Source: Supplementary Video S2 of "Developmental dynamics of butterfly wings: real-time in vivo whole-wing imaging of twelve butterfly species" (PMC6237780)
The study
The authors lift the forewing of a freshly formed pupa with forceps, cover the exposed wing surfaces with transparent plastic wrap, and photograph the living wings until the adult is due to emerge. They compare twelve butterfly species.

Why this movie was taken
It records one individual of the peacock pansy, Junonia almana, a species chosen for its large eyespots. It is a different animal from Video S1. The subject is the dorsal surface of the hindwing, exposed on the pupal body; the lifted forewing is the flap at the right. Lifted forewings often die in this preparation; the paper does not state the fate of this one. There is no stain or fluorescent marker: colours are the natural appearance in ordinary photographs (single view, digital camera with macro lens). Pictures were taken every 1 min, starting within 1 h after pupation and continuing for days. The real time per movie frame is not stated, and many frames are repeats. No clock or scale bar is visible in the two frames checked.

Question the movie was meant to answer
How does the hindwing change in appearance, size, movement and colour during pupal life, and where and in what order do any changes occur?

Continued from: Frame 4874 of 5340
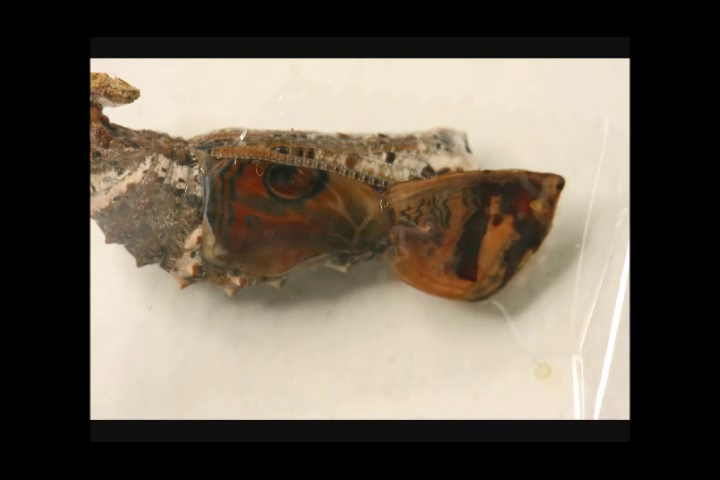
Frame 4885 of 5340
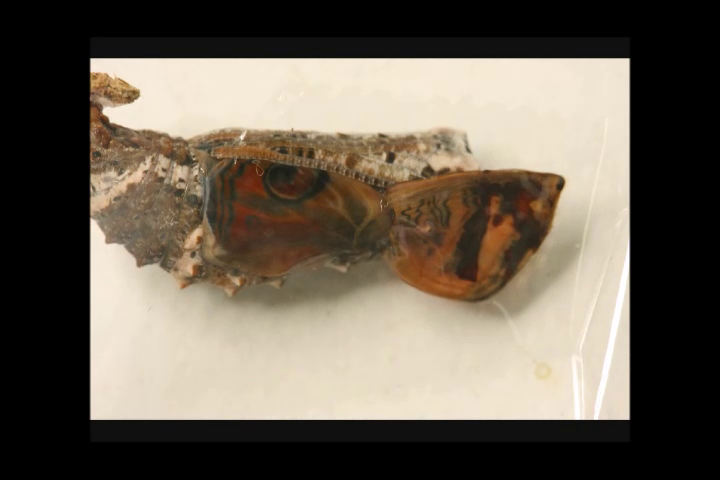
The hindwing makes no clear developmental step over this short interval; its scale cells have already laid out the dark pattern, and any added melanin is too little to separate from a slight overall change in tone. The large eyespot keeps its dark ring, pale inner ring and dark core. The submarginal lines hold their waves, and the base remains olive-dark around pale branching veins. The central field looks marginally duller, but the background shifts too, so this is not evidence of a new pigment wave. Melanin synthesis and scale hardening are probably continuing over a longer timescale, with the rear margin still lagging.

The outline and veins hold their positions, so the wing shows no lasting contraction or expansion. The forewing's nested basal lines also keep their courses beside the injury-melanised patches. Their persistence fits true wing pattern rather than a passing fold or fluid movement, but it does not by itself show that the scale cells there are still active.

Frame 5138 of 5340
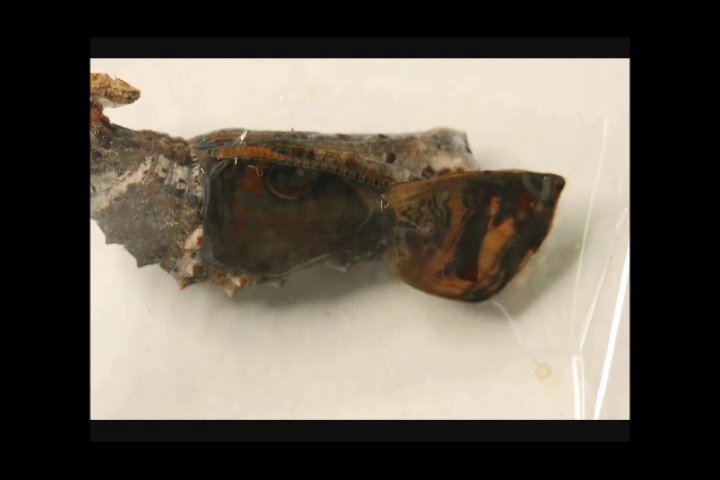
The hindwing is entering its final darkening, as pigment now masks much of the orange pattern instead of sharpening it. The central and basal field dulls steadily from red-brown to near-black. The pale veins at the base fade next, and the lagging rear margin darkens too. Orange lasts longest in the distal wing near the antenna, and the large eyespot keeps a thin pale ring.

Melanin in late-maturing scales probably contributes. Adult peacock pansies, however, have a largely orange dorsal hindwing, so black dorsal scales alone are an unlikely cause. Pigment on the wing's other face, a darkening body beneath, or fluid-wetted, densely packed scales could add to it. The outline holds, so the wing has not expanded.

The body beyond the antenna loses its pale patches late, while orange and dark bands emerge there, probably adult tissues seen through the pupal cuticle.

The forewing's lower lobe browns and gains dark streaks, and its basal bars persist. This fits further scale pigmentation, although tissue breakdown remains possible in the lobe.

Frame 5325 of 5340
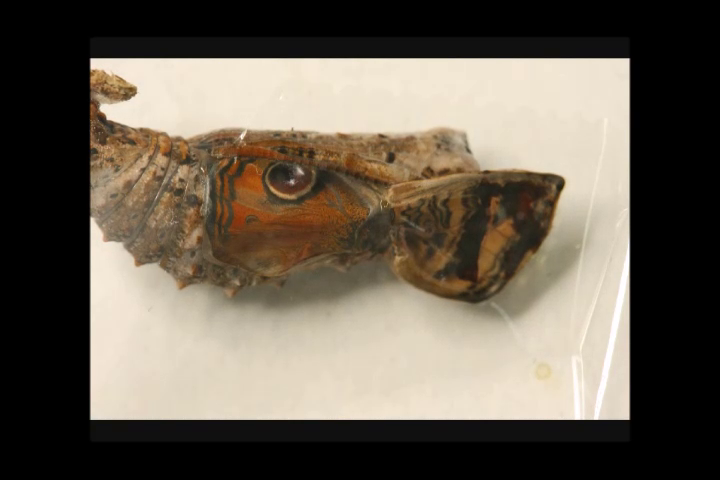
The hindwing's finished scale pattern emerges abruptly, probably because fluid around the adult wing is withdrawn and air replaces it shortly before emergence. The wing stays dark for most of the interval. Branching tracks and orange patches then clear near the base and rear margin, and soon nearly the whole wing turns vivid orange, with crisp black submarginal waves and sharply ringed eyespots. New pigment could hardly lighten tissue so quickly. In other insects, moulting fluid is resorbed before emergence; dry scales regain a refractive contrast with air and scatter light that wet scales transmit. My suggestion that late melanin helped blacken the wing now looks wrong; wet scales explain most of that phase. The hinge and a rear band stay dull, perhaps still wet.

The abdomen's segments become clearly separated by curved folds late, consistent with stretching or air entry beneath the pupal cuticle. The forewing pales along its edges and between its bars, suggesting it dries too. The hindwing outline holds, so the adult has neither emerged nor expanded this wing.

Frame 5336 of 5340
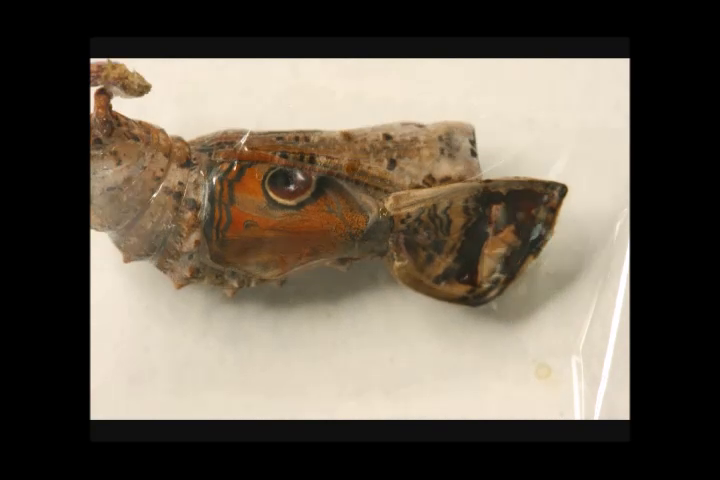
The pharate adult has probably moved inside its pupal case, as expected when emergence is near. The body shifts while the mark on the background stays put, unlike the earlier moves that carried everything together. The head end pushes forward, the abdomen changes posture beside the displaced twig, and its deep curved folds flatten, leaving a smoother, fuller surface. Abdominal muscles pumping haemolymph, or swallowed air, could produce this, although the plastic cover also shifts, so handling is not excluded. Because the folds have reversed so soon, a change in posture or internal pressure explains them better than the stretching I suggested earlier.

The hindwing keeps its outline, orange field, black waves and ringed eyespot, so its scales remain in their finished, probably dry state; the hinge and rear band are still dull.

The forewing tilts slightly, and its pale distal window creases and gains whitish glints, consistent with drying, stiff cuticle buckling. The pupal case shows no clear split, and neither wing has expanded.

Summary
The hindwing first contracts and reshapes, then builds colourless scales, then colours them in a set regional order. Frame numbers are used because real times are unknown. It starts as a translucent epithelial sac with visible tracheae, and a lighter zone spreads distally by about 700. Contraction pulses begin at about 450–630, come in bouts, are strongest at about 1500–2080 and then nearly stop. Meanwhile the epithelium draws back from the distal cuticle, refills the gap at about 1600–1700 and sets a new margin. Opacity rises fast by 2630–3301, probably as scale cuticle scatters more light; a slight peach tint at 3818 is real but doubtful as pigment. Between 3840 and 4511 orange-red, probably ommochrome, appears first at two eyespot sites, then across the distal and central wing. Dark pigment, probably melanin, follows: the large eyespot's outer arc by 4511–4566, then its core, the submarginal waves and the base by 4874. The wing nearly blackens by 5138, then clears abruptly to vivid orange at about 5284–5311, probably as moulting fluid is withdrawn from the scales. By 5336 the body has shifted, perhaps as the adult moves. The lifted forewing melanised in patches by 683, yet adjusted its edge and later formed patterned bars.

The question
The movie answers much of this. Appearance and colour are clear: translucent (804), whitish (3301), orange-red from the eyespots outward (4511), dark rings and submarginal waves, then base (4566–4874), overall darkening (5138) and sudden clearing (5311). The hinge and rear margin lag throughout. Size changes within a fixed cuticle: the tracheae move toward the base by about 7% of wing length between 850 and 1948, and the distal margin settles about 4–5% inside the cuticle by about 2050, then holds. The adult expansion is never reached. Movement is answered in part: hindwing pulses of about 1% of wing length leave the cuticle still, but their period cannot be given without real frame times. The shifts at 738 and 804 moved the whole preparation, and only 5336 suggests body movement. A second individual, in Video S1, repeats the pulses, the eyespot-first colour and the late clearing, so these are not peculiar to this animal.

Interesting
1. The pulses nearly stop just before fast whitening, after the margin has been reset. Pulsing may help move haemolymph or fit the two epithelia together. The timing is clear; the function is a guess. Blocking contraction, or tracking dorsal and ventral edges separately during pulses, would test it.

2. The forewing formed nested bars beside injury-melanised patches (4874, 5336). Scale cells near damage may survive and keep their colour fates, although its base showed no pulsing that I could detect. I am fairly sure of patterned scales at the base, less so in the lower lobe. Viability dye and later scale microscopy could test this.

3. The wing blackened, then cleared within a short stretch (5138–5311). Wetting and drying of finished scales could explain it; I am moderately sure, because new pigment could hardly lighten tissue and the other pansy did the same. Rewetting dissected wings in fluid of matched refractive index would test it.

4. In the large eyespot, red led, the outer dark ring followed, and the core darkened later, while the small eyespot changed less. Pigment timing may therefore not simply follow distance from the organiser; the mechanism is a guess. Staged expression of ommochrome and melanin genes, and focal cautery, would test it.

